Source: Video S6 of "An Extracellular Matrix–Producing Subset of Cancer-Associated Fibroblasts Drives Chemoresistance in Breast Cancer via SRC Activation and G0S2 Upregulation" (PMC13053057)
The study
The authors culture human triple-negative breast cancer cell lines in 3D collagen gels inside microfluidic tumor-on-chip devices, with or without primary fibroblasts from patients' breast tumors, and follow the cells live under chemotherapy drugs.

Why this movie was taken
It is the co-culture condition with paclitaxel; a companion movie shows the cancer cells alone with the same drug. MDA-MB-231 cells are mixed with extracellular matrix-producing cancer-associated fibroblasts (ECM-myCAFs), about 3.5 cancer cells per fibroblast, in 1 µM paclitaxel. Cancer cells were pre-stained red (CellTrace Yellow); the fibroblasts are unstained and seen only in transmitted light (grey). Green is a caspase-3/7 reporter in the medium; cells turning green are apoptotic. Single panel, 5x objective. The methods give one image every 30 min; the caption says 72 h, while the printed clock runs from 0.0 to 70.0 h over 71 frames, so about 1 h per frame. Scale bar 100 µm.

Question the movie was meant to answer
What happens to the cancer cells and to the fibroblasts over about three days in paclitaxel when they are cultured together?

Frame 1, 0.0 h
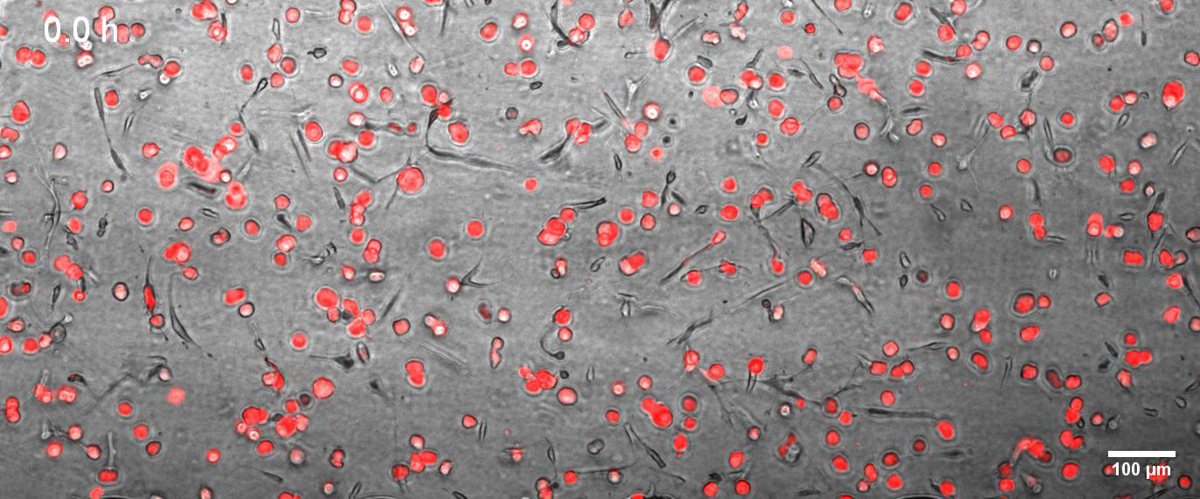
The system is a minimal breast tumor: MDA-MB-231 triple-negative cancer cells and ECM-myCAFs share a 3D collagen gel under 1 µM paclitaxel. The fibroblasts normally grip, pull on and remodel collagen, and they supply matrix and soluble signals that, in other tumor models, can help cancer cells survive chemotherapy. Paclitaxel binds and stabilises microtubules, so a cancer cell is usually harmed when it tries to divide: the spindle fails, the cell stalls in mitosis, and it then either dies or slips out without dividing properly. Because cells enter mitosis at different times, death should be staggered over days, and slowly cycling fibroblasts may be hit less. The caspase-3/7 reporter will mark when apoptosis executes.

At the start, nearly all CellTrace-labelled cancer cells are round, single or in small clusters, at several depths in the gel. This probably reflects recent embedding rather than mitotic arrest, since so many cells could hardly be in mitosis together this early. Many unlabelled fibroblasts have already spread into spindles with long, thin processes, some touching cancer cells, so they have engaged the matrix sooner. No caspase signal is evident in either population, so the culture begins essentially without detectable apoptosis.

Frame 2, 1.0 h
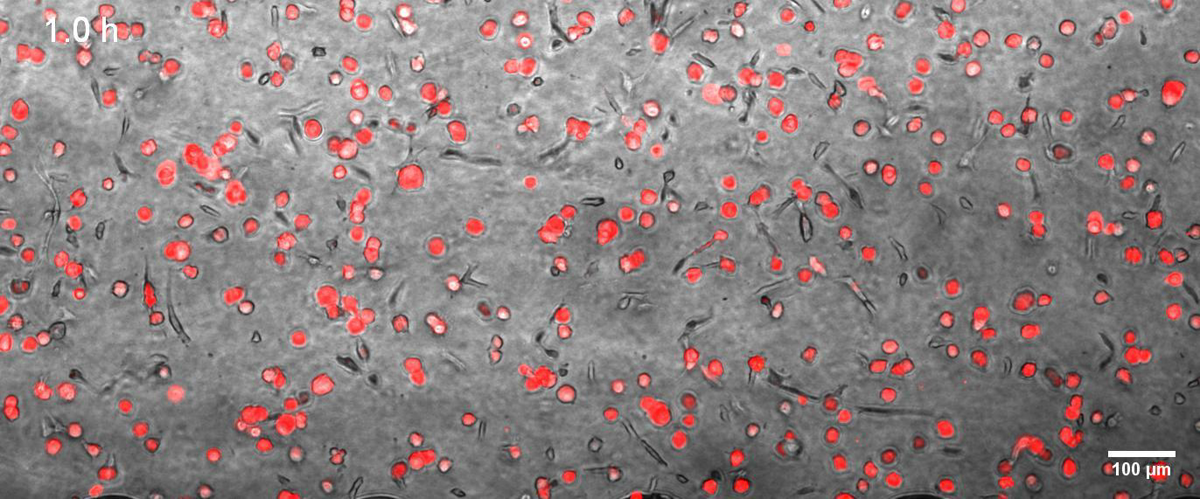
The fibroblasts are the active population in this first hour. Several pull in or lose their long, thin processes: left of the largest cancer-cell cluster, two fibroblast bodies joined at 0 h by a fine strand are now short and separate, and a similar strand to the cluster's upper right is gone. Other fibroblasts, including a branched one, keep their extensions, so this is not a general collapse.

Such extensions normally grow and retract as fibroblasts probe and pull on collagen. In other 3D collagen cultures they also depend on microtubules, so paclitaxel may contribute, but one hour cannot separate that from ordinary turnover or from a strand slipping out of focus.

The cancer cells stay almost in place and mostly round, with a few slightly more angular outlines that may be early attachment to the gel. No caspase signal is evident, which fits a drug that usually needs cells to reach mitosis before it kills them.

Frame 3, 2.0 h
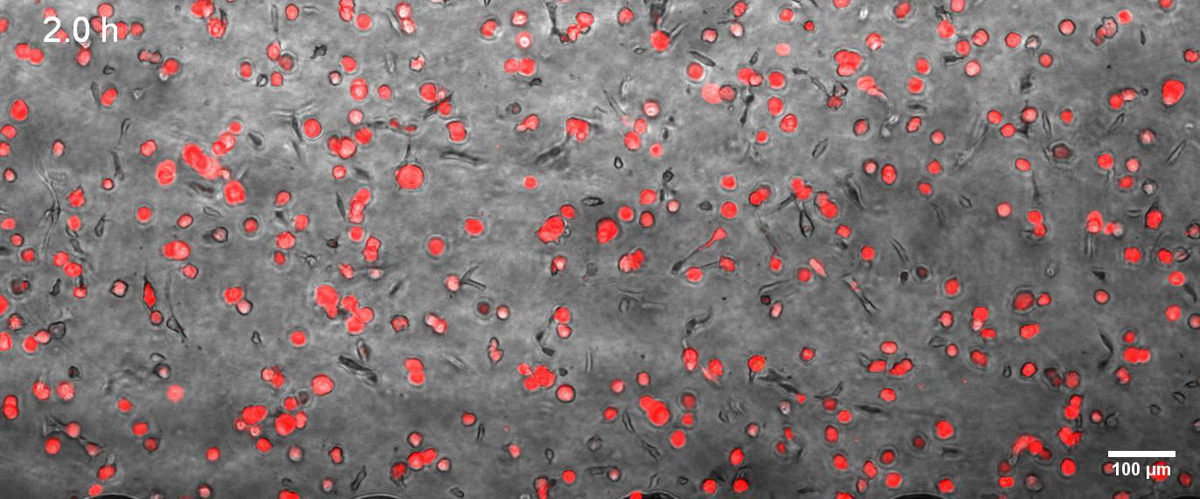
Fibroblast retraction is now widespread, and the cancer cells are beginning to show more polarity. Long, sharply outlined fibroblast profiles have fallen to roughly half their starting number within 2 h. Below the left-hand cancer-cell cluster, a fibroblast with a long process now has a shorter, rounder body, while the tip of its process curves toward a neighbouring cancer cell. A few cells resist: the long paired strand near the left edge persists, and one fibroblast extends a short tip. Fibroblasts in the companion untreated co-culture keep their long processes over the same hours, so paclitaxel probably drives the shortening. In other cell types the drug quickly frees the RhoA activator GEF-H1 from microtubules and so makes cells contract [PMC13559774], but nothing here reports that step.

A few cancer cells have gone from round to oval or pointed, with one raising a small protrusion, while their positions barely change. This strengthens the earlier hint of attachment, and probably reflects actin-driven protrusion into the gel, which can begin despite stabilised microtubules. One CellTrace-labelled cell, right of centre in the lower half of the field, now carries the first clear caspase-3/7 signal; every other cell is still negative.

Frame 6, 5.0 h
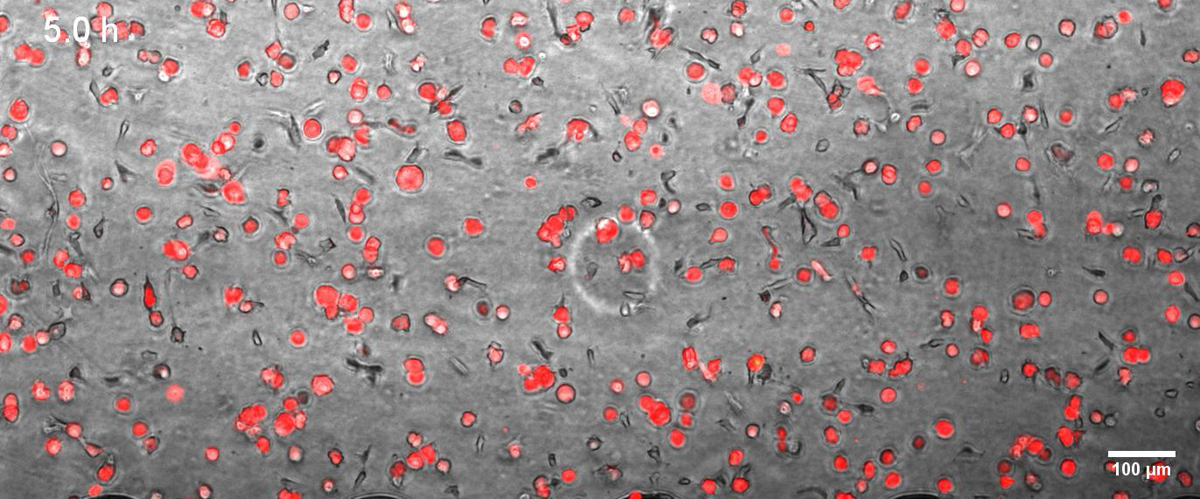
Apoptosis is still confined to one cancer cell: right of centre in the lower half of the field, the CellTrace-labelled cell that turned positive at 2 h keeps its caspase-3/7 signal and slowly brightens to 5 h. Executioner caspases are probably active in that cell. It may have been in or near mitosis when paclitaxel arrived, but damage from handling and embedding could also kill a cell this early. One positive cell among hundreds is not yet a drug response, and no fibroblast shows clear signal.

The fibroblasts have settled into a shorter form. Next to that dying cell, a long fibroblast draws in its body and is rounded against it by 4-5 h, and long profiles elsewhere stay at roughly half their starting number. Some cells still reshape: below the upper-left corner, a strap-like cell becomes a broad triangle with pointed corners, while the long paired strand near the left edge persists. Paclitaxel has therefore shortened these cells without freezing them. Cancer cells hardly change position, but several have rougher outlines or short points, and one in the left part of the field extends a small tip. This is probably actin-driven probing of the collagen, though without sustained migration.

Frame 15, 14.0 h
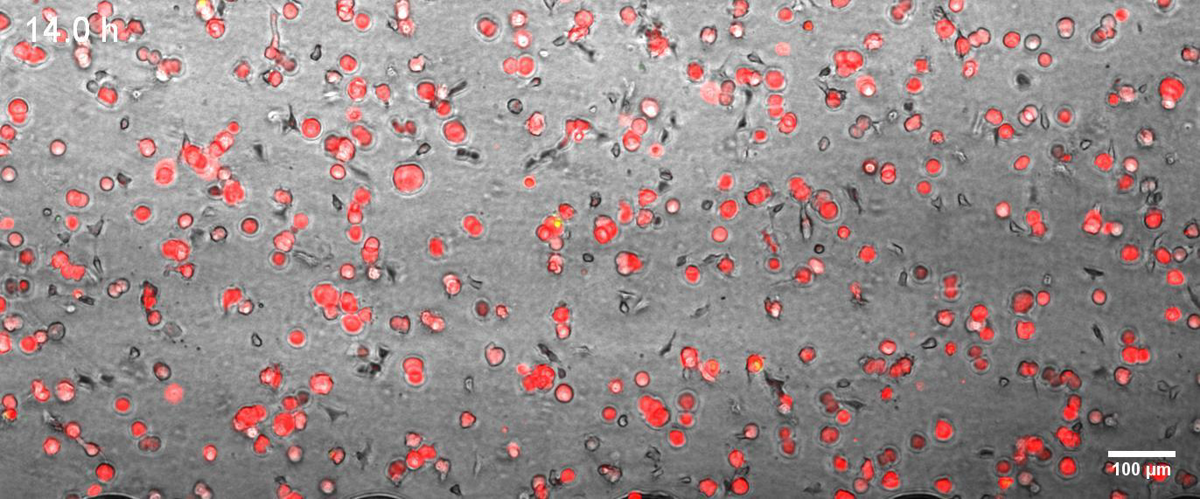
Paclitaxel's effect may now be starting to show: caspase activation spreads to a few more cancer cells, still a small minority. In the central cluster, one CellTrace-labelled cell gains caspase-3/7 signal at 12 h and is bright by 13 h. Others turn positive near the upper-left margin, at the left edge and beside the first dying cell, which stays positive. Right of the large left-of-centre cluster, a touching pair roughens at 13 h and a round cell beyond it shrinks to a ragged body by 14 h, neither with reporter, so surface collapse can begin without detectable caspase activity. This staggered onset fits cells reaching a faulty mitosis at different times.

Some cells do appear to pass through a division-like step. A cancer cell left of the central cluster, angular at 10 h, is round at 11 h and two-lobed by 12-13 h; two others in the left part of the field, round beforehand, become two-lobed by 12-13 h. They may have cleaved, or slipped out of a failed mitosis with a lobed shape; without a chromosome marker the two cannot be told apart.

Most fibroblasts remain short, compact or beaded. The long strand near the left edge, one of the last to hold out, disappears by about 7 h, with a faint speck of reporter nearby at 8 h. Some still reshape: one spindle below centre lengthens around 10-12 h before shortening. Widespread fibroblast apoptosis is not shown.

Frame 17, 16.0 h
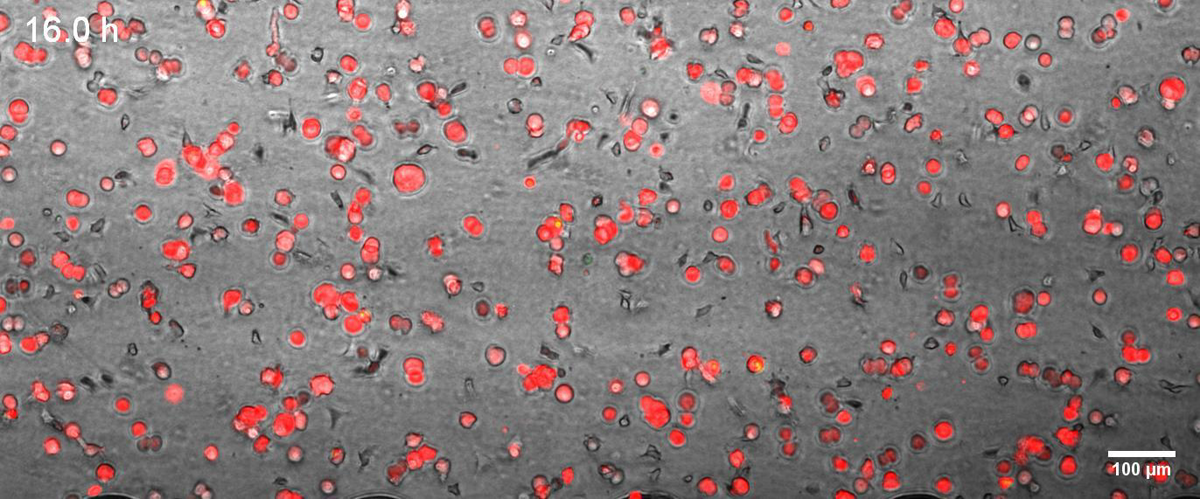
Apoptosis is still being added cell by cell rather than in a wave. In the large cancer-cell cluster left of centre, a small CellTrace-labelled cell is fairly smooth at 14 h, has a rougher edge at 15 h and carries caspase-3/7 signal by 16 h. The roughening is probably early apoptotic blebbing, in which actomyosin contraction deforms the membrane. Its neighbours stay negative, so the trigger looks specific to that cell, although the movie cannot show whether it failed in mitosis. Nearby, the cancer cell that had shrunk by 14 h stays compact and irregular, and the touching pair stays knobbly, both without evident reporter, so shape change alone does not establish apoptosis.

Just below the central cluster, a small unlabelled cell that was spread and triangular at 10 h, probably a fibroblast, has been compact since 13-14 h and shows faint reporter signal at 16 h that was absent at 15 h. A signal this weak in a single frame is not enough to call it dying. Most fibroblasts remain short and negative, though some still reshape: one beside a left-hand cancer-cell group lengthens into a spindle. Their retraction is therefore not yet equivalent to death.

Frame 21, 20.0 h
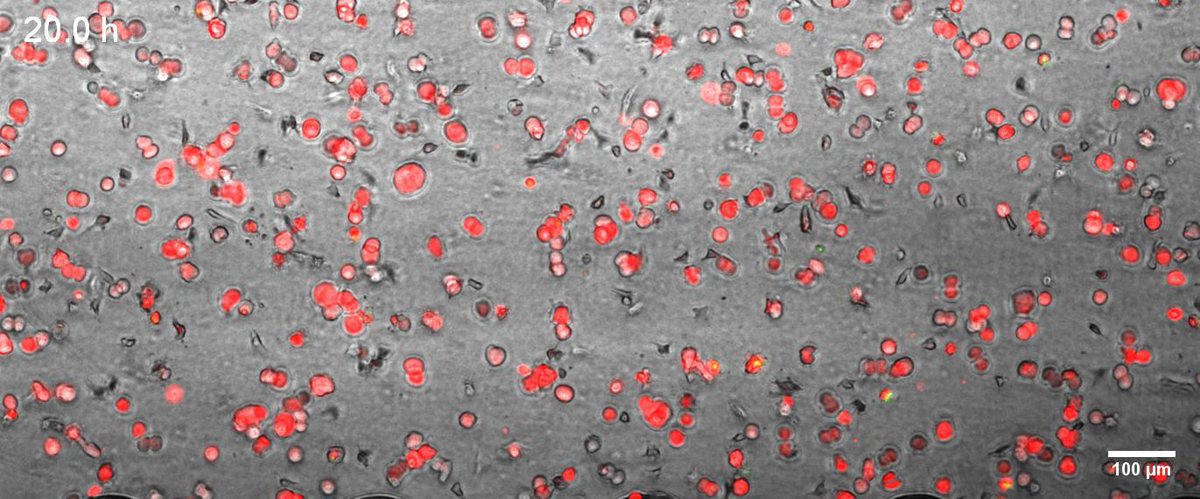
Cancer cells keep collapsing one at a time, with breakdown often running ahead of the caspase-3/7 reporter. Below the branched cancer-cell group in the upper left, a smooth CellTrace-labelled cell shrinks and sheds small bodies within an hour, by 17 h, then stays compact beside its debris. Two cells in a nearby group stay round through 19 h and are shrunken and ragged by 20 h. Abrupt shrinkage and fragmentation suggest apoptosis, but these cells show little or no reporter, so counting reporter-positive cells may miss deaths. Signal can also fade: the cell in the central cluster, bright at 13-15 h, has dropped to well under half by 20 h. The first reporter-positive cell becomes more irregular, while new signal includes a bright cell in the lower right by 20 h. Failed mitosis remains a probable trigger, but is not visible here.

The faint signal in the compact unlabelled cell below the central cluster is gone by 17 h and has not returned by 20 h, so it does not mark a fibroblast death. A small reporter-positive spot without CellTrace appears right of centre; it could be a fibroblast or cell debris. Most fibroblasts stay short and negative, though one below the branched group lengthens into a spindle, so retraction is still partly reversible under paclitaxel.

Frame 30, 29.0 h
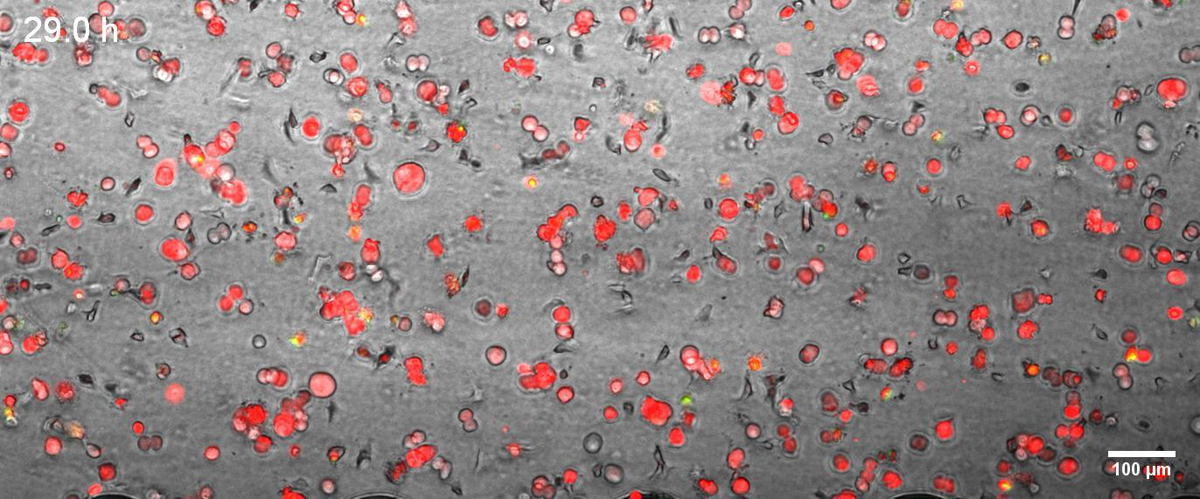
Cancer-cell apoptosis is now spreading through the population, still out of step, as expected if cells reach paclitaxel-damaged mitosis at different times. Reporter-positive bodies rise about threefold between 20 and 29 h. In the large cluster left of centre, a smooth CellTrace-labelled cell becomes knobbly by 23 h, probably through actomyosin-driven blebbing, and caspase-3/7 signal grows along the cluster's margin from 25 h. Above it, a cell round at 24 h is ragged and reporter-positive by 28 h. One of the cells that became two-lobed at 12-13 h, left of the central cluster, collapses by 25 h without clear reporter, so that division-like step did not secure its survival.

Below and left of the large cluster, a cell already compact at 20 h turns positive only by about 26 h. Some of the shrunken, reporter-negative cells noted earlier may therefore have been awaiting detectable signal rather than permanently missed. Many cancer cells remain intact. Just below the cluster, a pale angular cell rounds up and enlarges between 26 and 28 h while keeping its CellTrace. That suits entry into mitosis better than a failing membrane, though swelling before death is possible.

The fibroblasts diverge: one beside the cluster extends a long process, while another rounds up without reporter. Reporter without evident CellTrace appears lower centre at 24 h, so some fibroblast death is possible, but widespread death is not shown.

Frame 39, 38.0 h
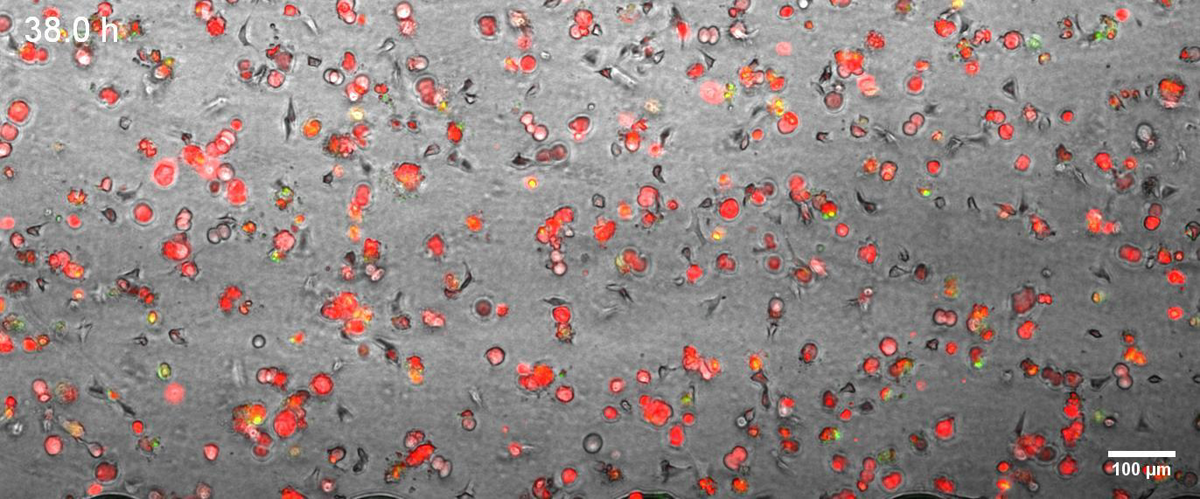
Cancer-cell death is accelerating, with several cells passing from intact to fragmented within an hour or two. The very large round cancer cell right of the branched group, smooth through 32 h, is shrunken and surrounded by shed bodies by 34 h, with faint caspase-3/7 signal around its remnant later. Its size suggests it may have slipped out of a failed mitosis with extra DNA before dying, but no DNA marker confirms this.

The order of steps differs between cells. A smooth neighbour gains reporter by about 34 h and is still rounded at 38 h, whereas a pair below the branched group turns lobed by 34 h with little or no signal. Reporter timing is therefore an imperfect clock for death. Signal also brightens within the large lower-left cluster from 34 h, while other cancer cells stay intact.

The fibroblasts diverge from this: one spindle between the dying cells lengthens and stays reporter-negative. They look injured or remodelled rather than broadly apoptotic, perhaps because fewer are dividing.

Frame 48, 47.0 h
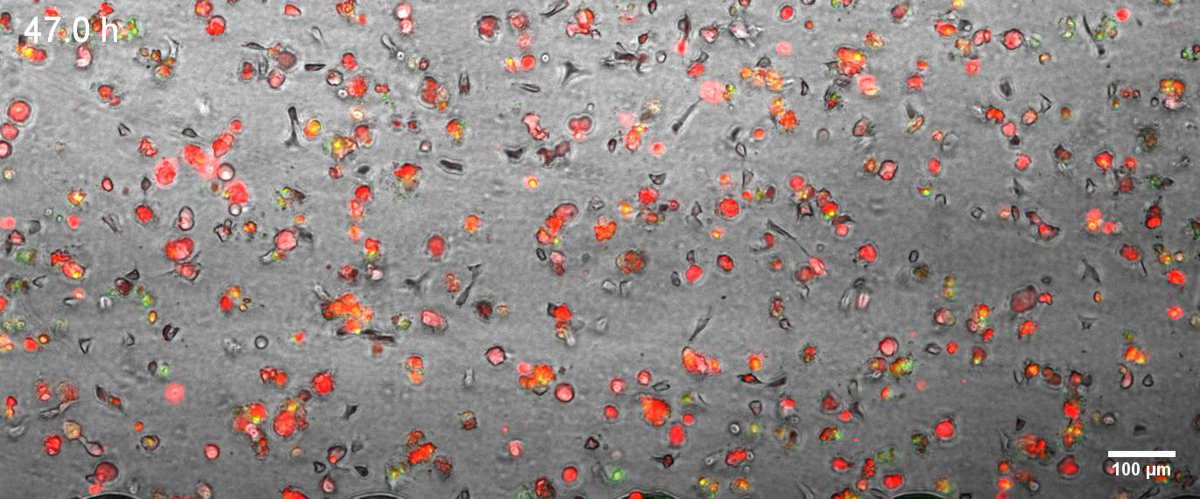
Apoptosis keeps spreading among the cancer cells, while a few fibroblasts regain a stretched shape. Right of the large cluster left of centre, a smooth, round cancer cell holds its form through 44 h, then shrinks and becomes ragged between 45 and 47 h. A long stable phase followed by fast collapse fits prolonged mitotic arrest before death, though this cell was already round in the first hours, and a round interphase cell could die the same way. A paler pair higher up distorts from about 40 h and turns knobbly by 46 h. Beside the large cluster, a cell already fragmented at 40 h gains clear caspase-3/7 signal only by 46-47 h, again showing that the reporter can lag behind breakdown. Signal also grows within the cluster.

Nearby, reporter-negative fibroblasts become a long spindle and a branched cell by 46 h, and other spindles appear elsewhere. These cells probably rebuild actin-based extensions despite paclitaxel, so early retraction was not lasting injury for them. Recovery is limited, however: long, sharply outlined fibroblasts are still well under half as common as at the start, while those in the companion untreated co-culture stay long and branched at this time.

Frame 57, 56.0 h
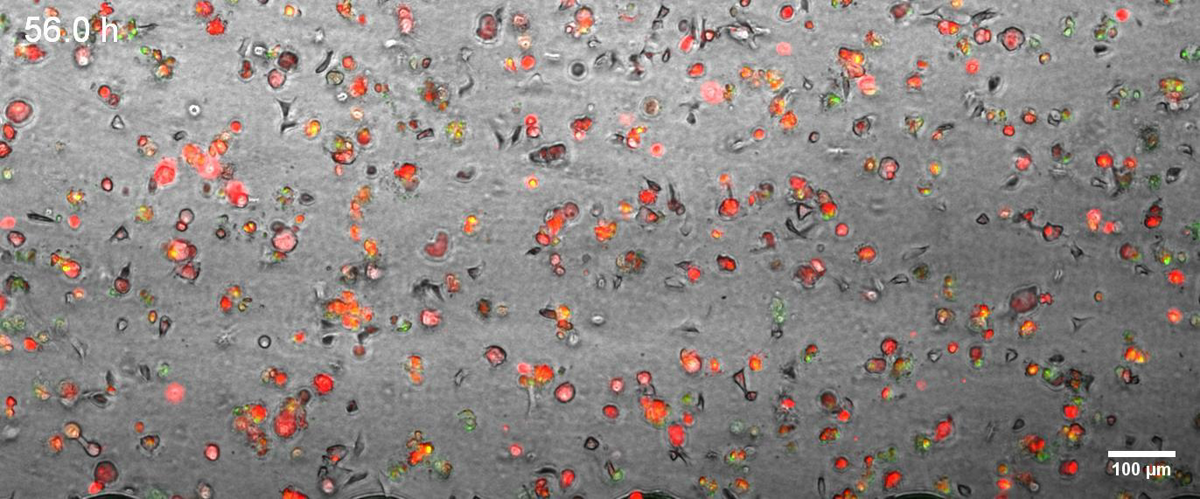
Cancer cells continue to die one by one, but the reporter stops tracking the toll: caspase-3/7-positive area levels off from about 50 h, while intact-looking, reporter-negative cancer cells fall by nearly a third across this interval. Old signals probably fade as new ones appear. Well above the large left-of-centre cluster, a big CellTrace-labelled cell stays intact through 50 h, then is ragged and reporter-positive by 53 h. In the chain of cells just above the cluster, the top cell stays smooth through 54 h, then becomes knobbly and reporter-positive by 56 h. In these two cells breakdown and signal appear within a few hours of each other. Further above centre, a labelled pair instead shrinks abruptly to two small round bodies at 50-51 h with no clear reporter. A large round cell right of the cluster stays smooth through 54 h and is deeply notched, without reporter, at 56 h. That could be early blebbing or a polyploid cell changing shape.

Two fibroblasts beside this cell switch within hours from branched to thin spindles, lie side by side by 54 h and are compact again at 56 h, with no evident reporter. Another higher up stretches, then branches. Such reversible cycles probably reflect actomyosin-driven probing of collagen, supporting survival with preserved contractility rather than paralysis by paclitaxel.

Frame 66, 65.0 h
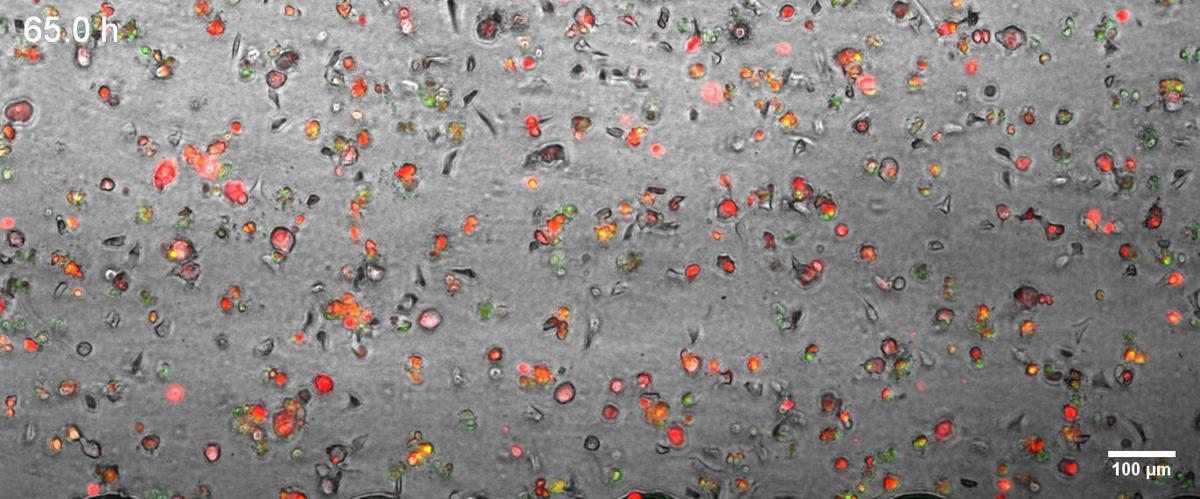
Cancer cells keep dying one at a time, and dying cells visibly lose their CellTrace label as caspase-3/7 signal appears. In a pair below the elongated central cluster, the upper cell is still labelled at 62 h, but by 64 h only pale, reporter-positive material remains there. Further down, the dark cell that collapsed at 45-47 h turns reporter-positive with little CellTrace left only between 64 and 65 h. Leaky membranes probably release the stained proteins, so a reporter spot without CellTrace need not be a fibroblast.

Ragged shape does not always mean death. Right of the large cluster, the touching cancer cells that have looked knobbly since 13 h, always without reporter, send out a process at 58-62 h and are replaced at 63 h by a single smooth, round labelled body, still round at 65 h. At least one of them was probably alive throughout and may now be rounding for mitosis or losing adhesion. The notched cell right of the large cluster bends and stretches through 62 h, then collapses by 63-64 h without clear reporter. Its notch was therefore probably a living shape change rather than terminal blebbing.

Fibroblasts remain mostly active: one apparently unlabelled cell rounds at 58-59 h, then spreads and becomes a spindle by 64 h, without visibly dividing. A darker, unlabelled round cell higher up shrinks and gains a faint reporter tint, so occasional fibroblast death remains possible.

